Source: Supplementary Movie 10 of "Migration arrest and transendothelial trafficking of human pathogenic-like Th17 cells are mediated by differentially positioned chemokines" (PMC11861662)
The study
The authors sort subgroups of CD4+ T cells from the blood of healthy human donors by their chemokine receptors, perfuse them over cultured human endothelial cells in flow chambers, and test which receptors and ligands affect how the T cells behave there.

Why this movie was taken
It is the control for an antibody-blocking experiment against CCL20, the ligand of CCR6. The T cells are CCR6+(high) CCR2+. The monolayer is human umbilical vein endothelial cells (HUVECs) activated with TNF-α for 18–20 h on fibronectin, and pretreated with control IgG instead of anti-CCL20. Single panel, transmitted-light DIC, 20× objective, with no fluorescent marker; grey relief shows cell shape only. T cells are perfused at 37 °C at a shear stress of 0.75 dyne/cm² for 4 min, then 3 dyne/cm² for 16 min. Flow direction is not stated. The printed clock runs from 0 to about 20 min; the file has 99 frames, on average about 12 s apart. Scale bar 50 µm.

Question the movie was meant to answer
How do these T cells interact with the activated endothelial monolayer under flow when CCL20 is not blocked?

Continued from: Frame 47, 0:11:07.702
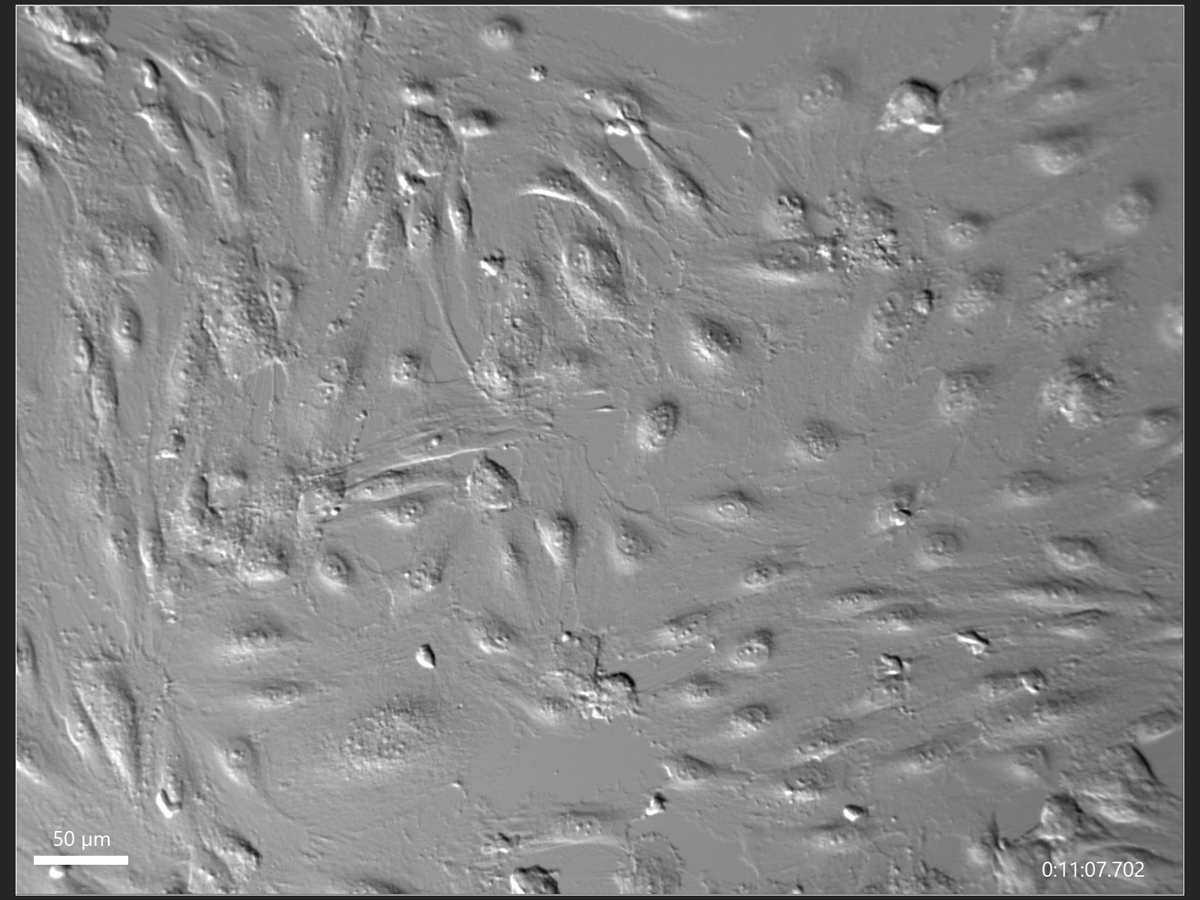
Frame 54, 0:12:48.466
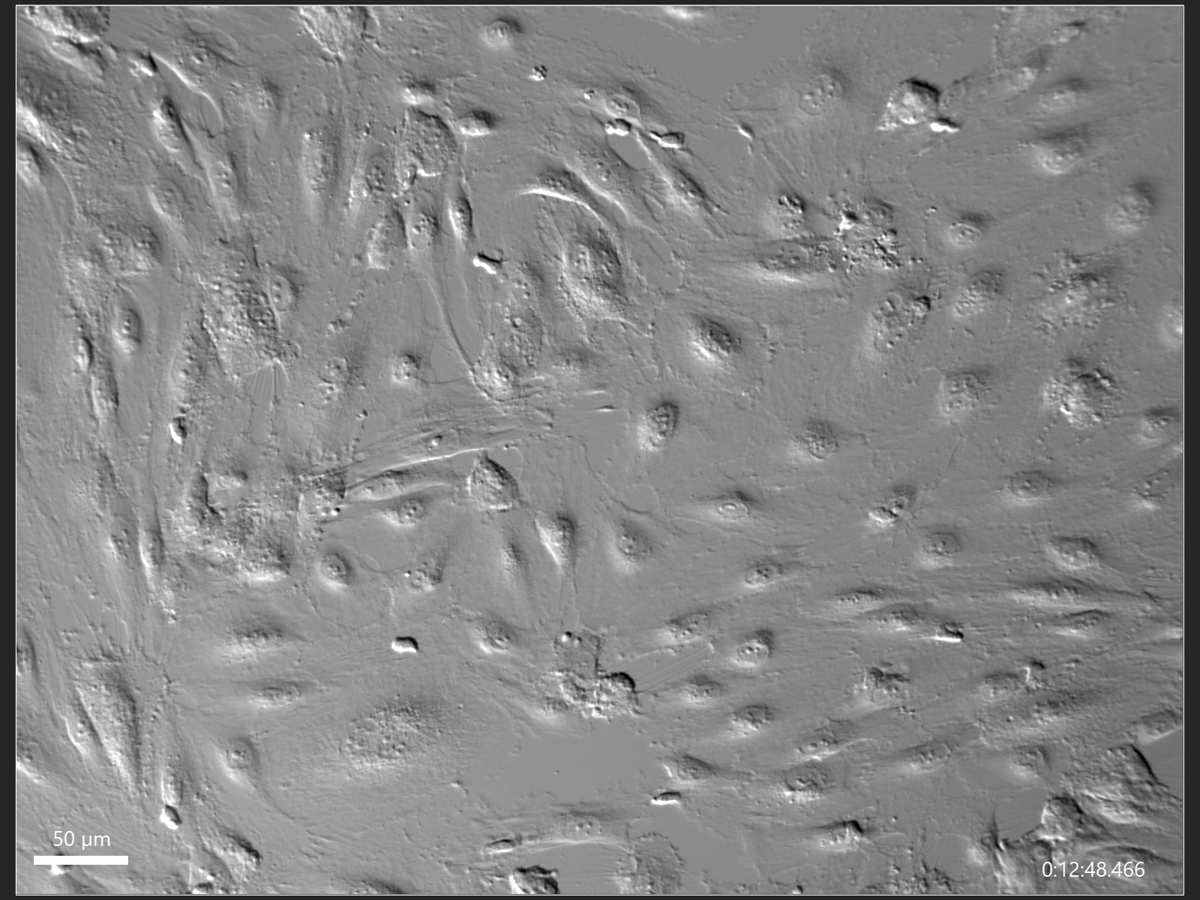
Most T cells keep crawling against the higher shear, but at least three flatten against the endothelium within about a minute and a half, the most convincing sign so far that diapedesis may be starting. In the lower right, a T cell at a HUVEC nucleus holds high relief until about 11:36. By 12:05 it has become a low, lobed, dark-edged patch around the nucleus and stays that way. Near the lower edge, the compact T cell that had left its nucleus loses its bright side between 11:22 and 11:51, then crawls about 10 µm in this low form onto another HUVEC nucleus. Toward the upper right, a third fades to a dark edge beside a nucleus by 12:48, and the centre-right T cell spreads along its own. A rod-shaped T cell nearby stays bright and raised, so a focus shift is unlikely. These cells have probably pushed actin-rich lobes beneath the HUVECs, though spreading thinly on top remains possible without a view in depth.

The others are still motile: the rod moves about 10–12 µm and shortens after stretching, and the lower centre-left cell elongates and moves about 13 µm. The monolayer opens no visible gap, so any crossing must be local and tightly sealed.

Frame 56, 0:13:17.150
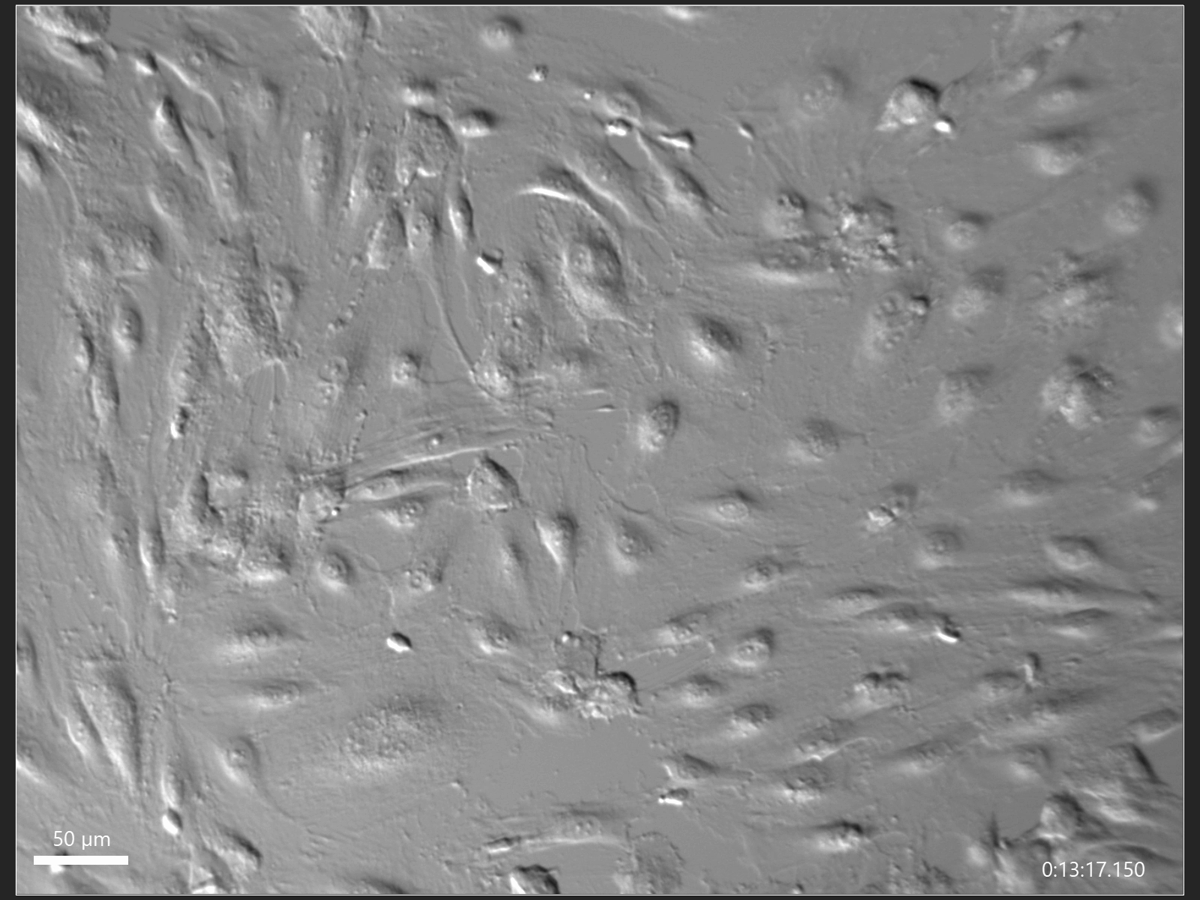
The attached T cells mostly contract and adjust in place over these 29 s, so this looks like a brief pause in crawling rather than a change in adhesion. The lower centre-left T cell draws in from an elongated to a rounder body and shifts about 4 µm, and the two-lobed one near the upper centre also becomes more compact. One of the neighbouring T cells close to the top edge instead stretches slightly along the endothelium. Myosin-driven contraction and fresh actin protrusion probably alternate here, with enough integrin bonds left to resist 3 dyne/cm²; no T cell clearly arrives or detaches.

The low, lobed T cell at the lower-right HUVEC nucleus stays in place without regaining a tall, rounded body, so its flattening has lasted over a minute. That is compatible with a position partly beneath the HUVEC, but also with spreading on top. Focus softens by 13:17, so the loss of HUVEC nuclear detail is not an endothelial response, and further progress in crossing cannot be judged.

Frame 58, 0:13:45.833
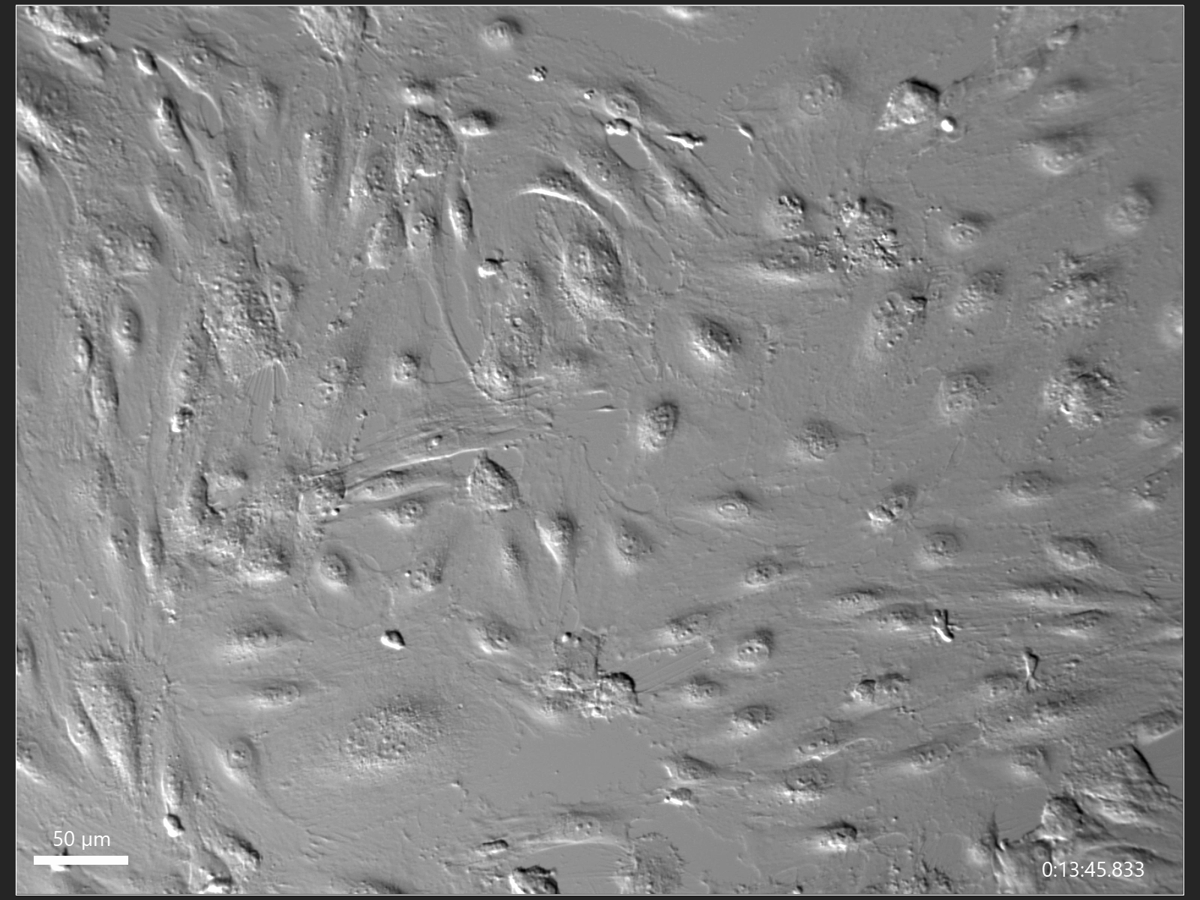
The attached T cells have resumed probing, pushing out several fine protrusions at once while their bodies barely travel. In the lower right, the compact T cell beside a HUVEC nucleus becomes upright by 13:31 and branched by 13:45. Its neighbour near the right edge keeps its rod shape but splays into small feet at one end. Sharper focus helps reveal these processes, but the new overall outline of the first cell is real. Branched actin growth probably drives them, perhaps testing the surface for chemokine, ICAM-1 or a place to cross. One T cell near the top edge thins and stretches about 5 µm along the endothelium, and the lower centre-left cell shifts about 4 µm.

The low, lobed T cell at the lower-right nucleus now lies mostly to one side, with the HUVEC nucleus clear beside it. It still moves while flattened, which fits either partial passage beneath the HUVEC or spreading on top. No T cell clearly detaches, and the monolayer opens no new gap.

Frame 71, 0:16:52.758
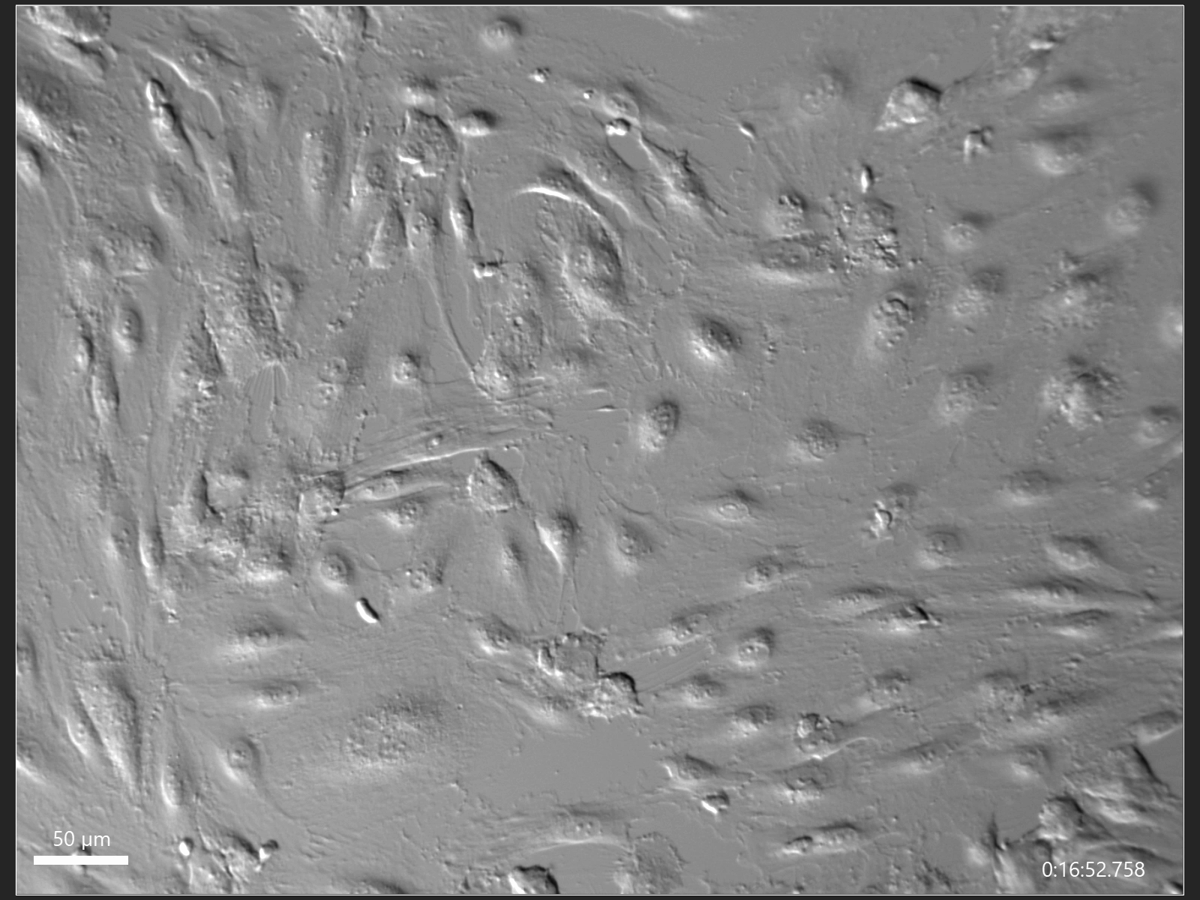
The T cells go back to crawling, and one shows that flattening here can be reversed. The low, lobed T cell at the lower-right HUVEC nucleus regains a raised body by 14:14, is a bright, compact rod by 15:26, and by 16:52 has spread over a second nucleus, about 40 µm from its 13:45 position. Its flattening at about 12:05 therefore looks less like committed diapedesis than I suggested; spreading on top is simpler, though a withdrawn probe beneath the HUVEC is possible.

The branched T cell nearby lies down along a HUVEC nucleus by 14:43, but keeps a bright rim until about 16:38, so it has thinned rather than clearly sunk. Its right-edge neighbour goes further: the raised rod shrinks from about 15:26 and has almost lost its bright side by 15:54, leaving only a low dark edge that stays in place. That edge argues against detachment and makes this cell the better candidate for passing beneath, though very thin spreading is possible.

The lower centre-left T cell moves about 20 µm as a short rod, and one near the top edge flattens onto an elongated HUVEC by about 16:38. The continuing search probably reflects renewed actin protrusion and integrin turnover. The monolayer opens no obvious new gap.

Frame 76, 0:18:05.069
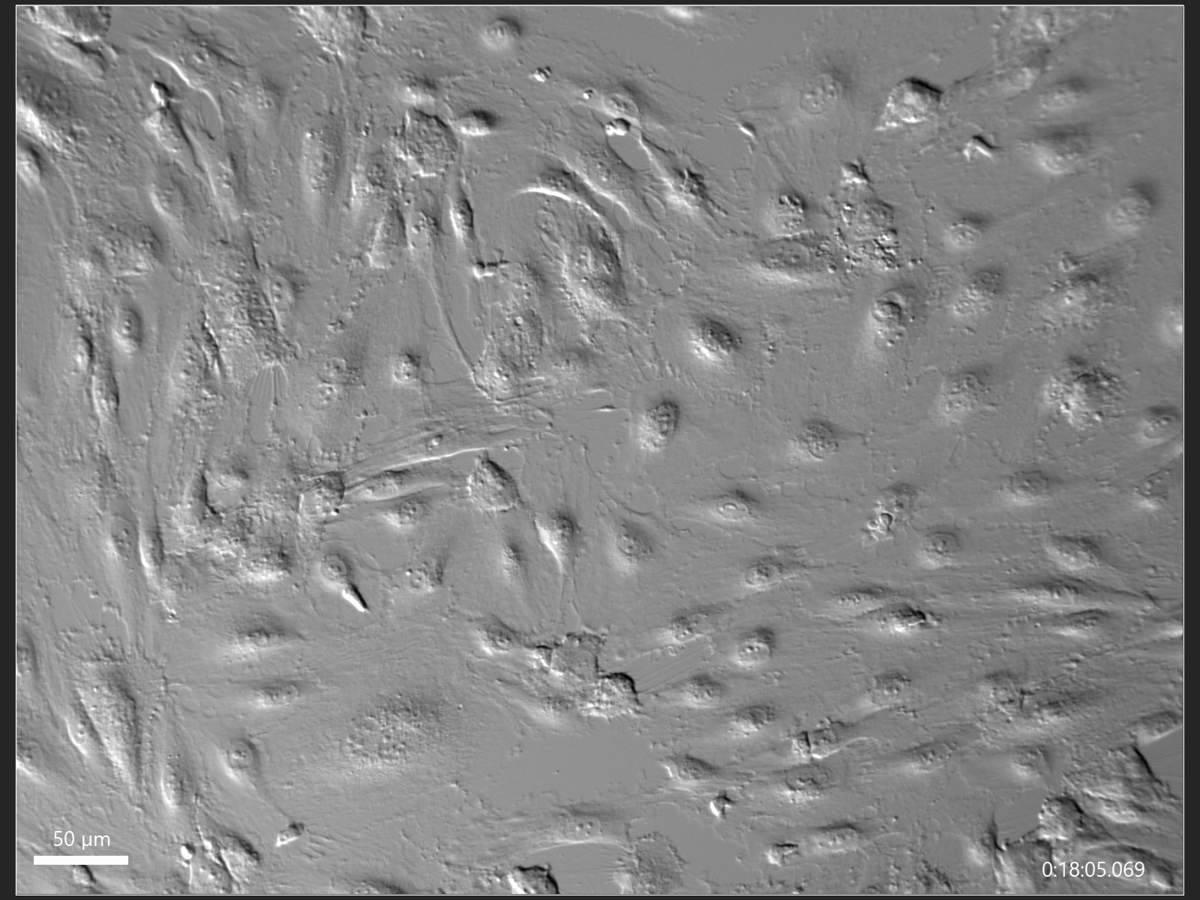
Most T cells keep crawling or spreading on top while a few stay low, so the population is now split between searching and possible early diapedesis. The lower centre-left T cell stretches from a short rod into a thin, tapered one and reaches back toward a HUVEC nucleus, shifting roughly 10 µm. Another, at the lower left, leaves the edge of a granular HUVEC from about 17:07 and moves about 14 µm onto smoother endothelium. Actin protrusion with integrin release at the rear probably still drives both.

Beside the granular HUVEC at the upper right, an upright rod spreads from about 17:07 into a ragged body with several short protrusions, yet keeps its bright relief, so it is probably probing on top. In the lower right, the branched cell loses most of its bright rim while its dark edge persists along the nucleus, and its right-edge neighbour remains only a low dark edge, now for over two minutes. Both are candidates for crossing, the neighbour the stronger, although either could be spread thin on top. The reversible flattener stays spread at its second nucleus. The monolayer shows no obvious new gap, and there is no mass detachment.

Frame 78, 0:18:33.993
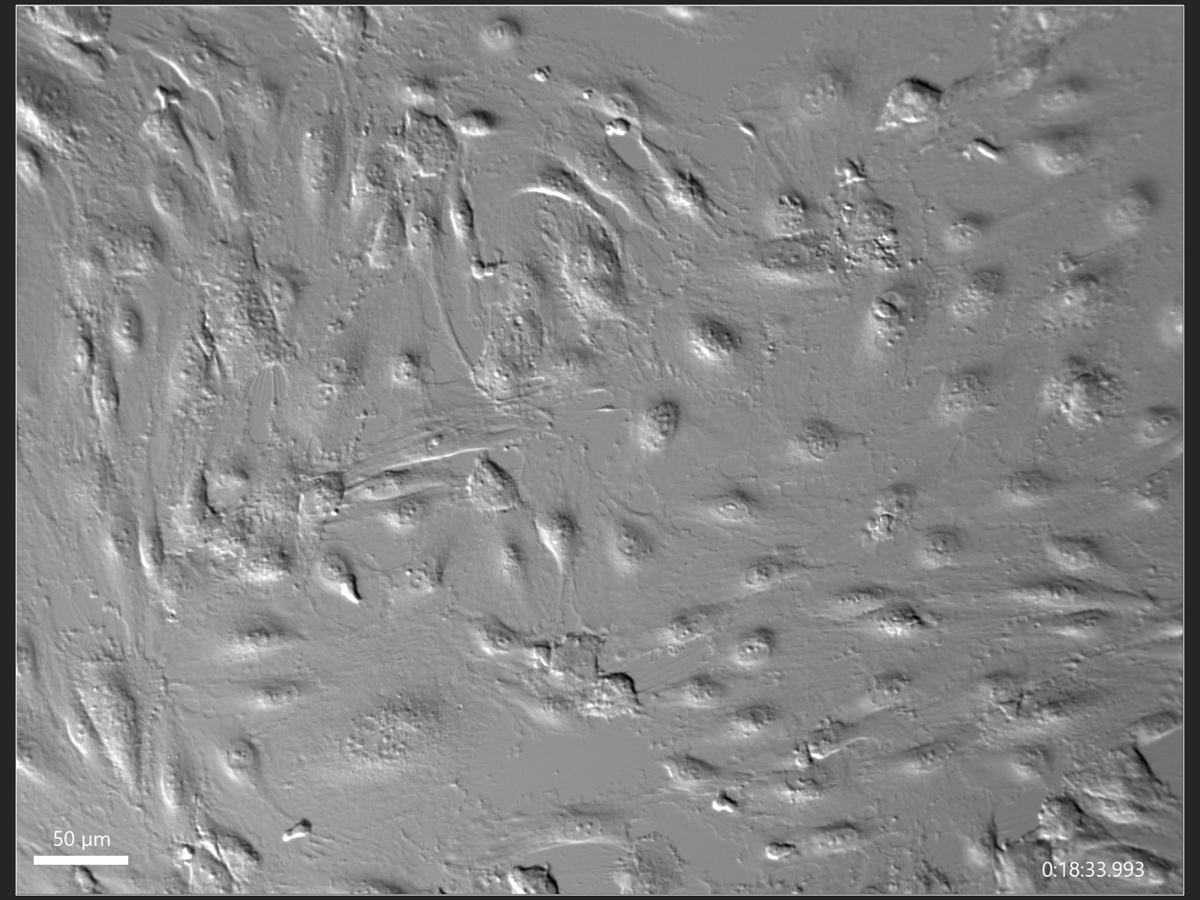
Most raised T cells contract or reshape in place over these 29 s, while holding on at 3 dyne/cm². The lower centre-left T cell shortens its tapered rod and pulls the free tip about 5 µm back toward the HUVEC nucleus it had reached. The one at the lower left moves about 4–6 µm farther onto smoother endothelium as its flat outline rounds up into two raised lobes. Near the upper right edge, a T cell standing on two feet straightens into a rod. Myosin contraction and fresh actin protrusion, with integrin bonds kept, probably explain these changes.

In the lower right, the branched T cell, still low over its elongated HUVEC nucleus, loses part of its dark edge, though nearby nuclei are as sharp as before. It may be spreading thinner or slipping partly beneath the HUVEC. Its right-edge neighbour is still just a low dark edge, and the T cell beside the granular HUVEC stays ragged but bright, which favours a position on top. No T cell clearly detaches, and the monolayer opens no new gap.

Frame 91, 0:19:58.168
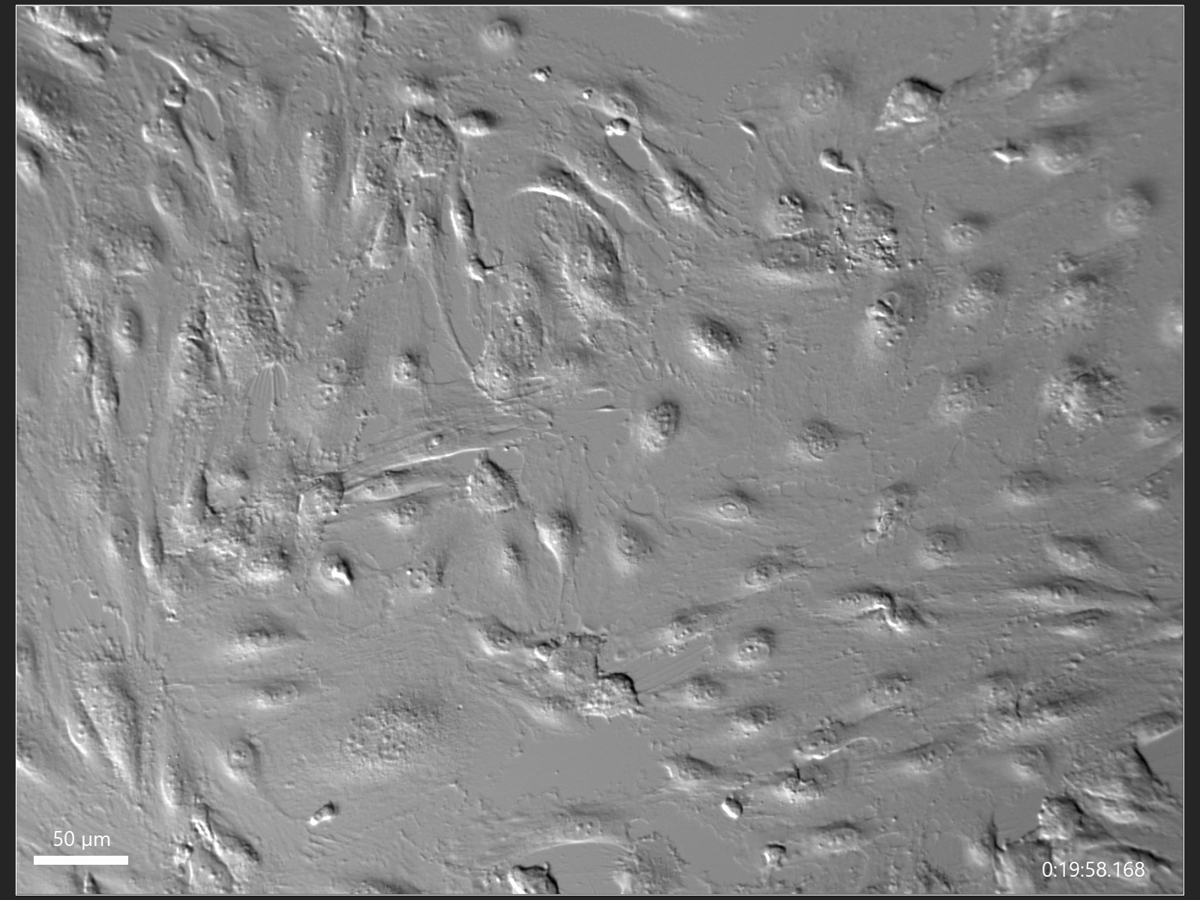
Some T cells come out of their low, spread state and crawl again, so flattening here is often a reversible phase of motility rather than a one-way step into diapedesis. In the lower right, the branched T cell that had lain low over an elongated nucleus regains a raised, curved body from about 19:17, which argues against it having slipped fully beneath. The ragged T cell beside the granular HUVEC at the upper right gathers into a smooth, raised body by about 19:46 and ends roughly 10 µm away. Withdrawal of exploratory protrusions and myosin contraction probably explain both.

Not every cell rises. The right-edge neighbour remains only a low dark edge, now for about four minutes, and is the best remaining candidate for crossing. The flattener that recovered earlier crawls about 12 µm onto a third nucleus and flattens again.

The lower centre-left T cell pulls in its rod and gathers over the HUVEC nucleus it had reached, while the lower-left one crawls about 16 µm. Between 19:54 and 19:58, sampled about every 0.6 s, cells barely change and none visibly rolls through: those remaining are firmly adherent and slow. The monolayer opens no obvious new gap, and no complete crossing is demonstrated.

